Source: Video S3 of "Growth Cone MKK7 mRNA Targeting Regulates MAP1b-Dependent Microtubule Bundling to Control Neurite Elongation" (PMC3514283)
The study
The authors use N1E-115 mouse neuroblastoma cells, which put out neurites when starved of serum and replated on laminin, to study the kinase MKK7, an activator of JNK signalling, during neurite outgrowth. MKK7 is knocked down with siRNA.

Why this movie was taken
It is part of the examination of the cytoskeleton after MKK7 knockdown. Living, differentiating cells express GFP-tubulin, which labels microtubules, and are filmed by fluorescence confocal microscopy. Contrast is inverted: darker means more GFP-tubulin signal. Left column: control cells. Right column, labelled MKK7: MKK7 siRNA-transfected cells. Top row: wider view with a blue box; bottom row: the boxed region enlarged about twofold. Black arrowheads in the bottom panels mark a neurite to follow. The printed clock is in hours:minutes and runs from 00:00 to 00:30; 16 frames, so about 2 min apart if evenly spaced. Scale bars 25 µm (the caption gives one value; the bar lengths in both rows fit it).

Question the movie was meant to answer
How are microtubules arranged in the neurites over time, and does this differ between control and MKK7-knockdown cells?

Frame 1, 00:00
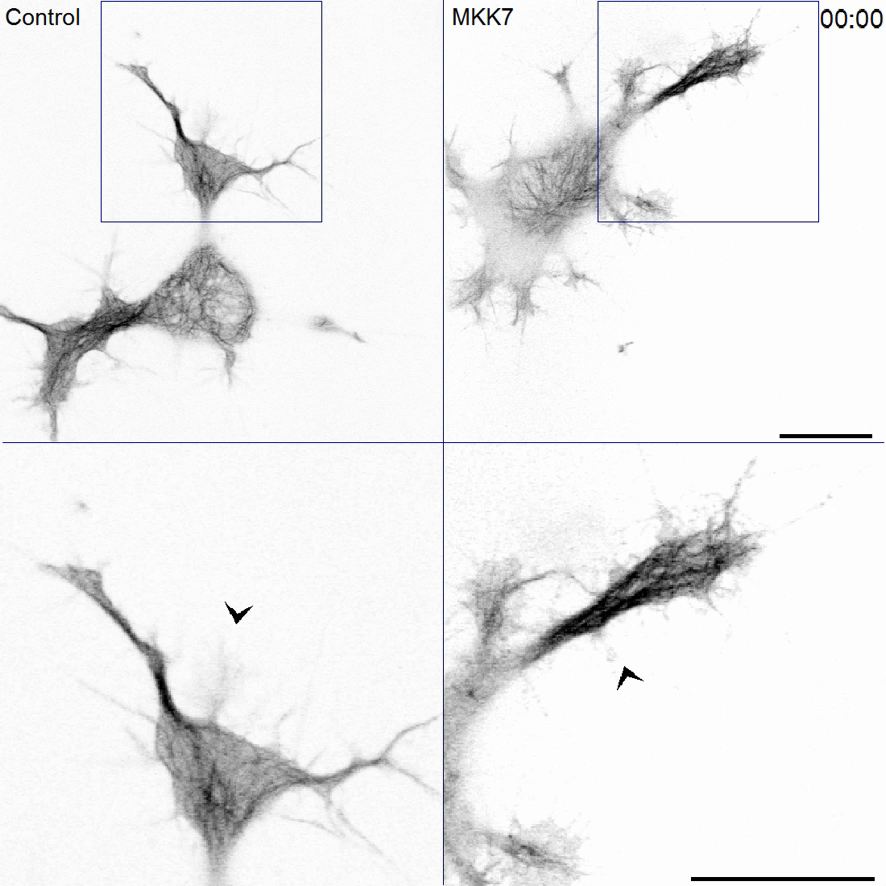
Neurites grow when microtubules extend from the cell body, become bundled by associated proteins into a stiff shaft that also carries transport, and splay into the growth cone, where actin drives exploration. In other neurons, JNK phosphorylates microtubule regulators such as MAP1B and the stathmin-family protein SCG10 (SCG10: PMC4162472), so losing its activator MKK7 could change how microtubules are bundled or stabilised. GFP-tubulin reports both polymer and free subunits, so strong signal probably means many filaments packed together, or a thicker process.

At the start, both cells already have neurites. The control cell body, with a rounded void where the nucleus sits in its microtubule cage, connects through a pale neck to a triangular enlargement, probably a neurite branch point. Its fine mesh converges into a narrow shaft, densest at its base and tapering to a small growth cone; a second process forks into thin branches. The arrowhead sits by faint, slender protrusions with little tubulin, perhaps a neurite just starting.

The MKK7-knockdown cell has a broad body with a loose microtubule array and a pale neurite base. Beyond it, microtubules gather into a thick bundle, then spread into a frayed distal region about 8 µm across, with criss-crossing filaments and many fine side projections. A second, short process with a frayed end leaves the body's flank. This is one cell per condition, and a single frame cannot show whether the packed array is stable or turning over.

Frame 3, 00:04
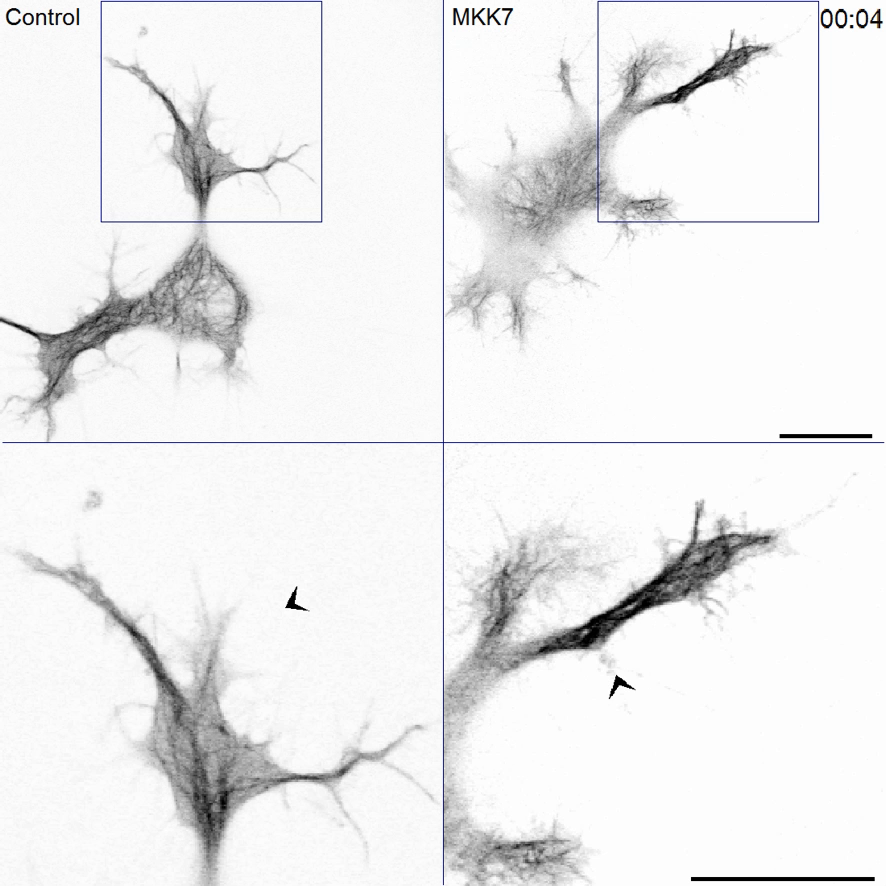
The control cell is turning the faint protrusions near the arrowhead into a young neurite: microtubules now run into them as a tapering bundle, first clear at 00:02 and longer and wider by 00:04. Filaments in the triangular enlargement behind have partly realigned toward it, probably as growing plus ends follow actin-rich protrusions and are captured there. The older neurite has straightened and its tip has moved a few micrometres outward, while the dense stretch at its base has thinned out. Its array is therefore being rearranged within minutes.

The MKK7-knockdown array is not frozen either. Its wide distal region narrows from about 8 to 5 µm and packs more tightly, tubulin-containing side spikes change, and a branch near the base fans out into frayed filaments. The main neurite's dense tip advances only 2–3 µm, and the small projection by the arrowhead stays short and almost tubulin-free. Narrowing could reflect tighter bundling, actomyosin contraction or some filaments leaving; GFP-tubulin alone cannot separate these.

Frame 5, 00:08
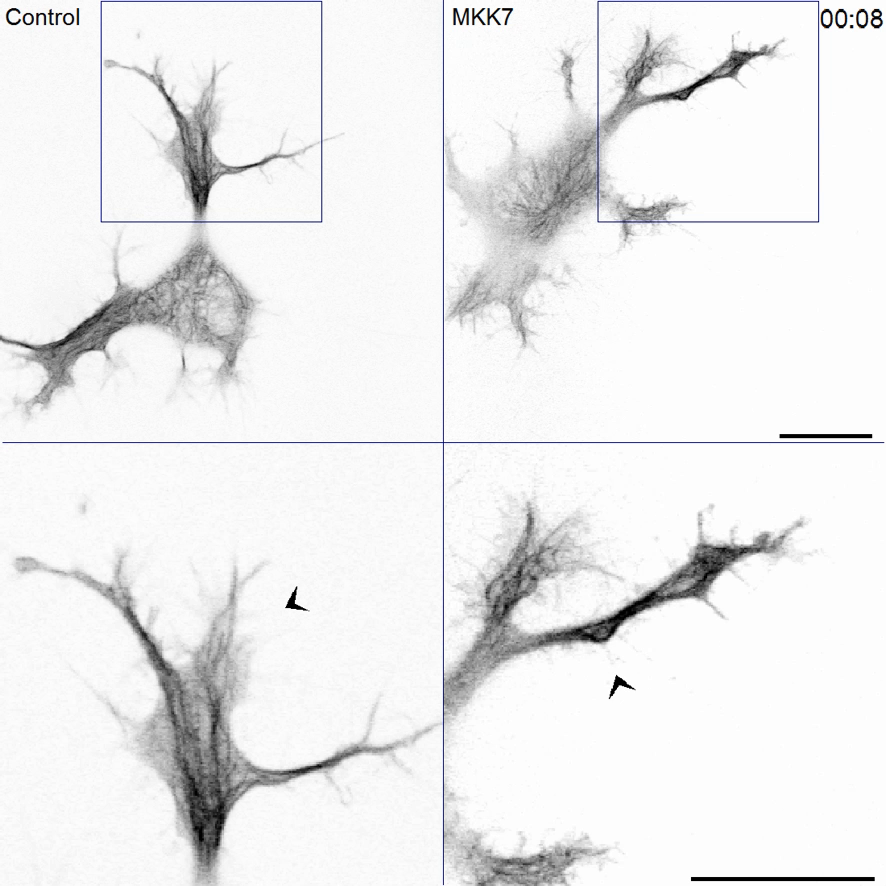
The control cell is consolidating its shape: it gathers its microtubules into parallel bundles that feed each process. The triangular enlargement narrows as the web along its flank toward the forked process draws in, and its mesh becomes long strands converging on the shaft. The young neurite by the arrowhead advances its tubulin-rich front by about 7 µm and is broader, with several loosely spaced microtubules fanning toward a forked tip. The forked process loses most branches on its soma-facing side, keeps an upright one and lengthens along its main arm, probably because filaments in that arm are retained while those in the lost branches are not. The older neurite stalls, with a small swollen tip and new side spikes.

In the MKK7-knockdown cell, the thick neurite keeps narrowing, leaving a compact distal knot, while tubulin creeps about 3 µm into its tip. At the arrowhead, bent microtubules now fill a small bulge in the shaft wall, possibly a branch starting, or filaments buckling as the shaft contracts. The frayed basal branch gathers into denser, looped strands.

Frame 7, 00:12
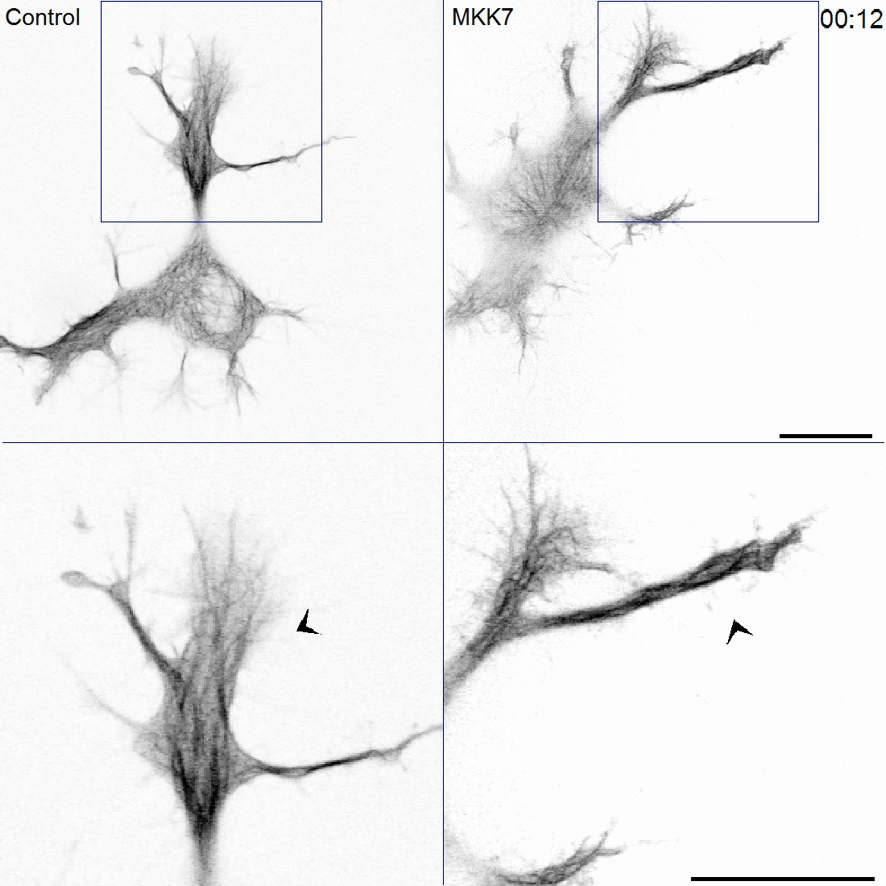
The control cell is now filling the young neurite with microtubules while its neighbour shortens. By 00:10 filaments splay through a broad, brush-like end beside the arrowhead, and by 00:12 it reaches several micrometres farther out. Its long strands run back into the shared trunk, so plus-end growth probably feeds it, perhaps with sliding of existing filaments. GFP-tubulin in this part of the cell is now more than a third above its starting level and has fallen by about 15% in the rest, with the visible total steady, which fits redistribution. The older neurite shortens by roughly 7 µm, suggesting, but not proving, competition for tubulin or transport. The forked process thins and loses its upright side branch, but its tip still advances.

In the MKK7-knockdown cell, the bulge flattens within two minutes, so it was more likely transient buckling than a stable branch. The shaft straightens into closely packed, roughly parallel strands and loses most side spikes, while its tip barely advances. Its basal branch instead re-fans and sends out a longer, thin extension, so this cell can still extend and splay microtubules.

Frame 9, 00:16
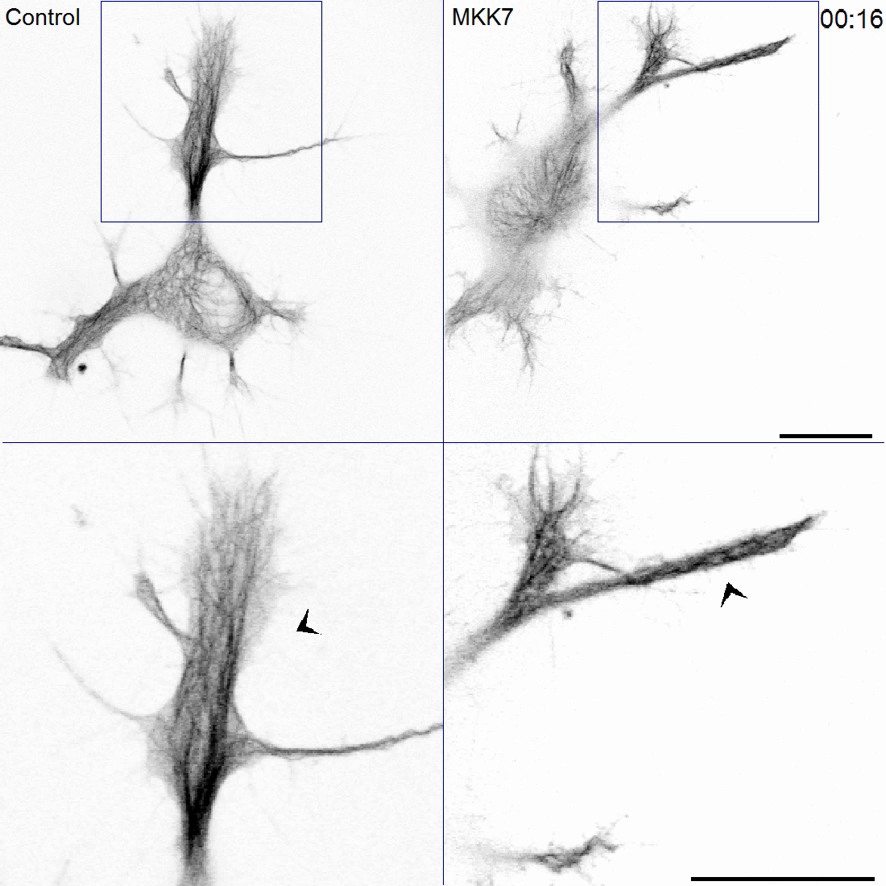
The control cell keeps investing in the young neurite, which gains another 5–7 µm. Long filaments that were splayed and faint at 00:12 now run nearly parallel into its still-loose tip, as expected if the bundle consolidates behind growing ends. The older neurite loses its fork by 00:14 as it shortens, and by 00:16 has about half its 00:12 length. Its root also shifts outward along the trunk, so part of this loss may be merging with the advancing trunk rather than pure retraction. The thin opposite process persists with less tubulin at its base.

In the MKK7-knockdown cell, the basal branch's thin extension reaches the main shaft by 00:14 and forms a taut bridge by 00:16; contact is likely, but simple overlap is possible. The shaft beyond it stays closely packed, while its base pales and draws into a trunk about half as wide as at 00:06. The knotted tip smooths into a taper but moves only about 2–3 µm, partly because the whole shaft shifts sideways. The basal branch gathers its fan into a few curved bundles, so microtubule remodelling continues there. The separate flank process has thinned to a strand whose connection to the body is barely labelled.

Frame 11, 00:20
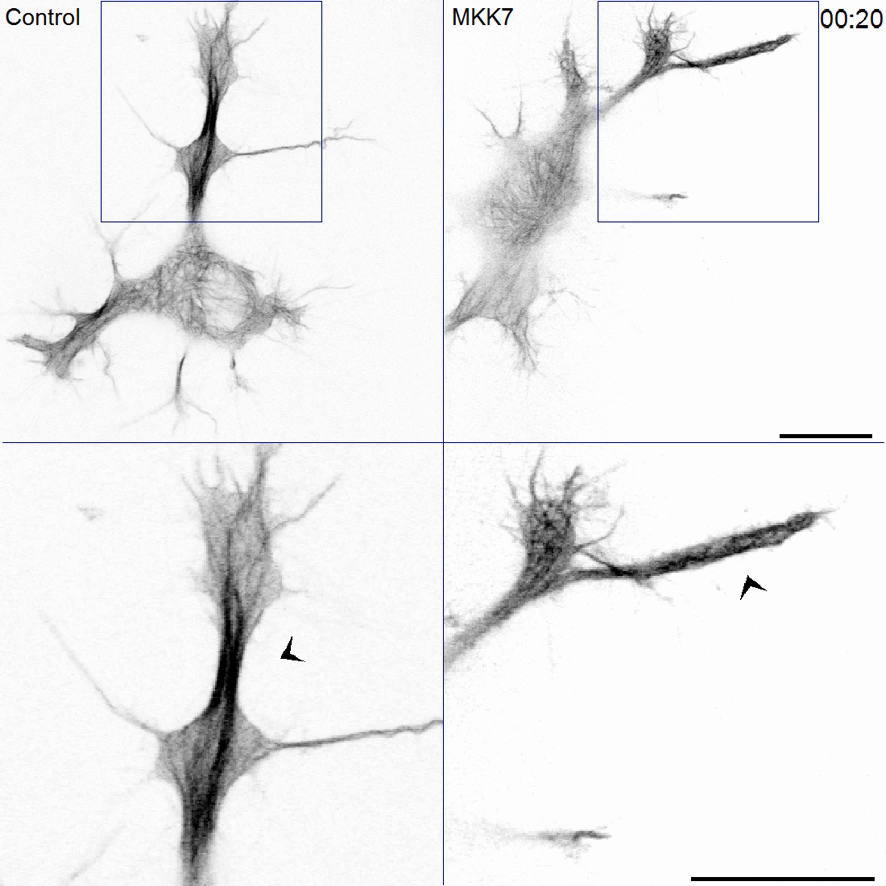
The control cell is turning its loose neurite into a shaft with a separate growth cone. Between 00:16 and 00:20 the stretch beside the arrowhead narrows from roughly 9 to 4 µm and its GFP-tubulin darkens. The signal summed across it falls much less than its width, so existing microtubules are mostly being drawn together, probably by crosslinking proteins, actomyosin squeezing inward, or both; in other growth cones, myosin II supplies the force that bundles microtubules in the neck (PMC7563147). Beyond it, filaments stay sparse and splayed in a broad end, and tubulin enters thin fingers, one reaching about 5 µm farther. The older neurite rounds into a stub by 00:18 and is gone by 00:20, consistent with resorption into the trunk.

The MKK7-knockdown shaft stays packed almost to its tip, which hardly moves. Tight bundling is thus not unique to knockdown; here the contrast is that the control bundle opens into a growth cone. The basal branch gathers into a looped mesh with radiating spikes. Its thin extension now passes across the shaft and emerges faintly on the far side, so the earlier bridge was at least partly overlap.

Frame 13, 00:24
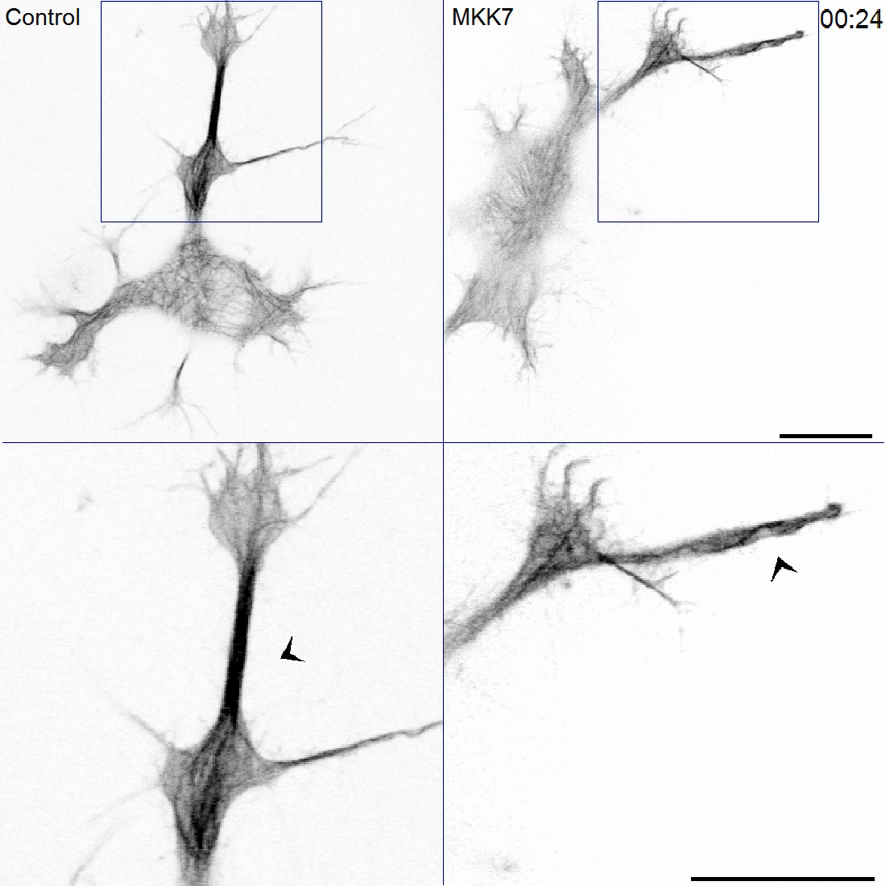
The control cell finishes drawing its young neurite's loose microtubules into a compact shaft. The bundle beside the arrowhead narrows from about 4 to 3 µm and straightens by 00:24, while the neck where it opens into the growth cone moves several micrometres outward. Bundling therefore spreads distally, probably through crosslinking and actomyosin squeezing at the back of the growth cone, whose sparse filaments still splay into thin fingers. The signal summed across the shaft also drops, so some tubulin probably leaves as the rest packs. Behind the shaft, the dense strand through the triangular region loosens into separate strands, so compaction is local.

The MKK7-knockdown shaft takes on a wavy, twisted outline and a thinner end, as if its microtubules coil around one another or buckle under contraction. Its tip gains about 2–3 µm and ends in a small hooked knob rather than a splayed cone. The basal branch flattens and keeps fewer, hooked spikes. Its thin extension lengthens beyond the shaft and by 00:24 projects freely from the far side. The flank process, already a thin remnant, disappears between 00:22 and 00:24, leaving a blurred spot nearer the body; it may have recoiled or lifted out of focus.

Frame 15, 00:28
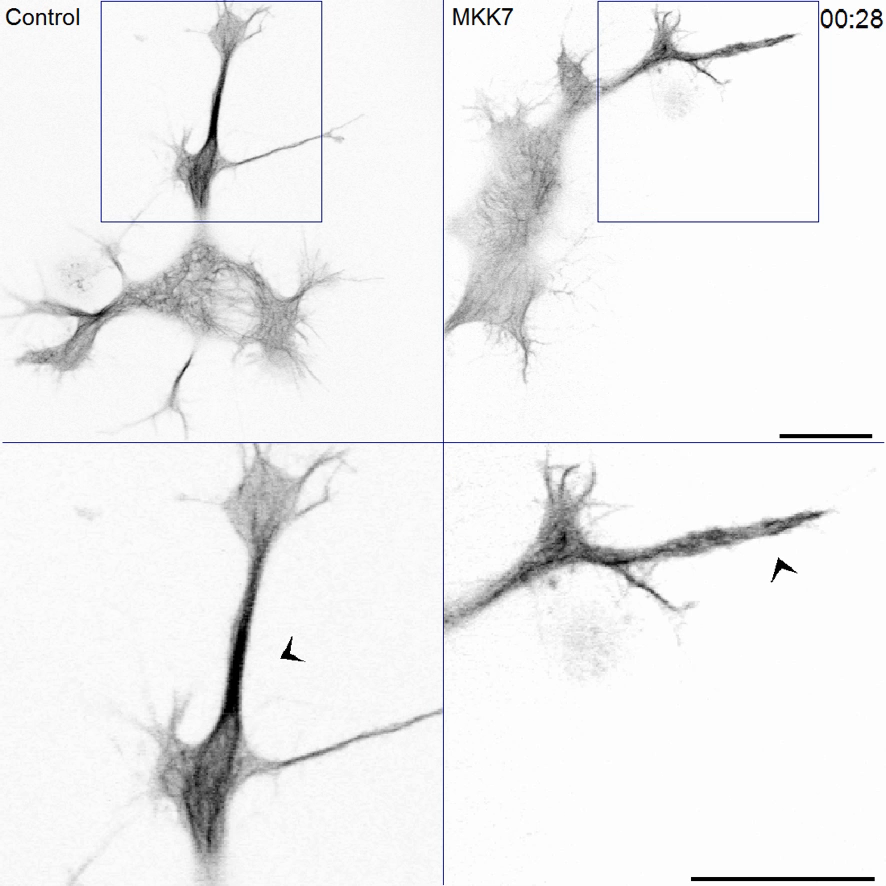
The control cell extends its bundled shaft farther toward the growth cone, but the new stretch holds fewer microtubules. The neck moves about 2-3 µm outward by 00:28, and the shaft now tapers: its base stays dense while its outer half is thinner and paler, with one strand slightly separated beside the arrowhead. The cell may be stretching a fixed set of filaments over a longer shaft, or losing some distally; in developing neurons, microtubule arrays can also flow back toward the soma (PMC9635824). Slight defocus could lower the signal too. The growth cone keeps its sparse, spread filaments but shifts sideways, and its fingers bend. Tubulin-containing spikes also sprout from the trunk's flank.

The MKK7-knockdown neurite remodels without lengthening. Its terminal hook opens into a narrow loop at 00:26, then a blunt-to-pointed taper by 00:28, as if bent microtubules straighten, while the tip ends about 2 µm back. The shaft remains packed and wavy to its end. The basal branch narrows and its spikes curl, whereas the crossing extension thickens and gains a webbed base at the shaft, making a real junction plausible.

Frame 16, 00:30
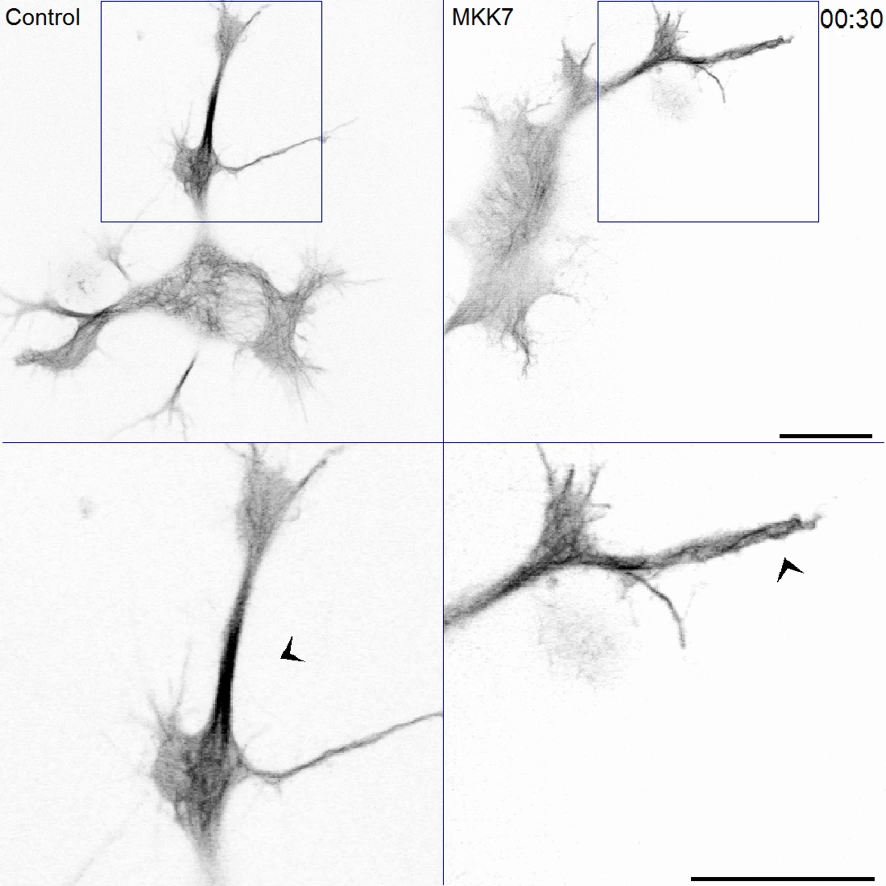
The control cell keeps its young neurite's bundle but pauses its outward spread: the neck stays roughly in place while the growth cone narrows by a couple of micrometres and loses or folds back side fingers, keeping one straight one. At the shaft's base, the bundle separates into strands that fan into the trunk, whose own filaments become a more diffuse mesh, and the neck joining the trunk to the soma pales. That neck may hold fewer filaments or have risen out of focus. The opposite process bends near its root, probably because tension there has slackened.

The MKK7-knockdown neurite again reshapes without growing. Its tip withdraws 1–2 µm and becomes a knobby hook. Its distal shaft pales by roughly a third without widening, showing wavy strands around a paler core, so it has lost filaments or focus rather than clearly spread them apart. The crossing extension swings and curves with its free end, but stays joined to the shaft by its webbed base, supporting a real branch.

Over 30 minutes, the control moved from splayed microtubules to a bundled shaft behind an open growth cone. The knockdown stayed bundled nearly to its tip, which advanced about 12 µm by 00:24 and then lost 3–4 µm. One cell each cannot establish that MKK7 loss causes this.

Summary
Neurites form when microtubules enter protrusions, are crosslinked into a shaft and splay into an actin-driven growth cone. In the control, filaments entered faint protrusions at a branch point at 00:02–00:04, filled a broad, loose brush by 00:16, then drew into a dense shaft about 3 µm wide by 00:24. A sparse growth cone remained beyond it. The tubulin-rich front gained at least 25 µm in about 20 minutes and its cone reached the image edge. GFP-tubulin in this region rose by half until 00:16 while the rest of the cell lost signal and the visible total stayed steady; it then fell back, with the shaft tapering and the cone narrowing by 00:30. A neighbouring neurite shortened and was gone by 00:20.

The MKK7-knockdown neurite began with a frayed distal array about 8 µm wide. It narrowed by 00:08, became a straight, packed bundle by 00:16, turned wavy by 00:24 and paled by 00:30. Its dense tip gained about 9 µm by 00:16 and 12 µm by 00:24, then withdrew 3–4 µm. Its basal branch kept splaying and regathering, and a process from the cell body's flank thinned and disappeared by 00:24. Both arrays were therefore dynamic, but arranged differently along the neurite.

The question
The movie answers partly. It clearly shows arrangement over time: the control goes from loose, splayed filaments (00:08–00:16) to a compact shaft opening into a growth cone (00:20–00:30), whereas the knockdown shaft stays packed nearly to a narrow tip (00:16–00:30). The difference here is where bundling stops rather than whether it occurs: the control shaft at 00:24 is just as compact, and dark enough to saturate the display. A second, smaller control process, on the far side of the cell body, also forms a compact shaft with a spread end, while the knockdown's basal branch stays splayed, so not every knockdown process lacks an open end. The movie does not establish that MKK7 loss is the cause: there is one cell per condition, the control neurite is newly forming while the other already exists, and intensity mixes filament number with thickness, focus and display scaling. Filament growth and stability were not measured.

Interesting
1. The control neurite first widens and fills, then compacts and loses tubulin, while a neighbour is resorbed (00:12–00:20). In hippocampal neurons, actin waves widen a neurite, admit a burst of microtubule polymerisation and fade in about 30 minutes (PMC4805541); a similar wave here is a guess. Resorption could reflect competition for tubulin or merging with the trunk. Imaging Lifeact with GFP-tubulin, and photoactivating tubulin in the older neurite, would separate these.

2. The knockdown tip and basal spikes become hooked, and the shaft wavy (00:24–00:30). Microtubules may keep growing or sliding against a tip that no longer advances, or buckle under actomyosin contraction. The shapes are clear, but any link to MKK7 is a guess. EB3 comets, tubulin speckles and brief blebbistatin treatment could separate these, with siRNA-resistant MKK7 as rescue.

3. On the far side of the control cell body, a tubulin-rich process appears at 00:02–00:04, lengthens and grows its own spread end, although a pale gap separates it from the body. It kept growing, and the main trunk's neck pales in the same way by 00:30, so a thin or out-of-focus neck fits better than severing. A membrane marker, z-stacks and photobleaching recovery would test continuity.

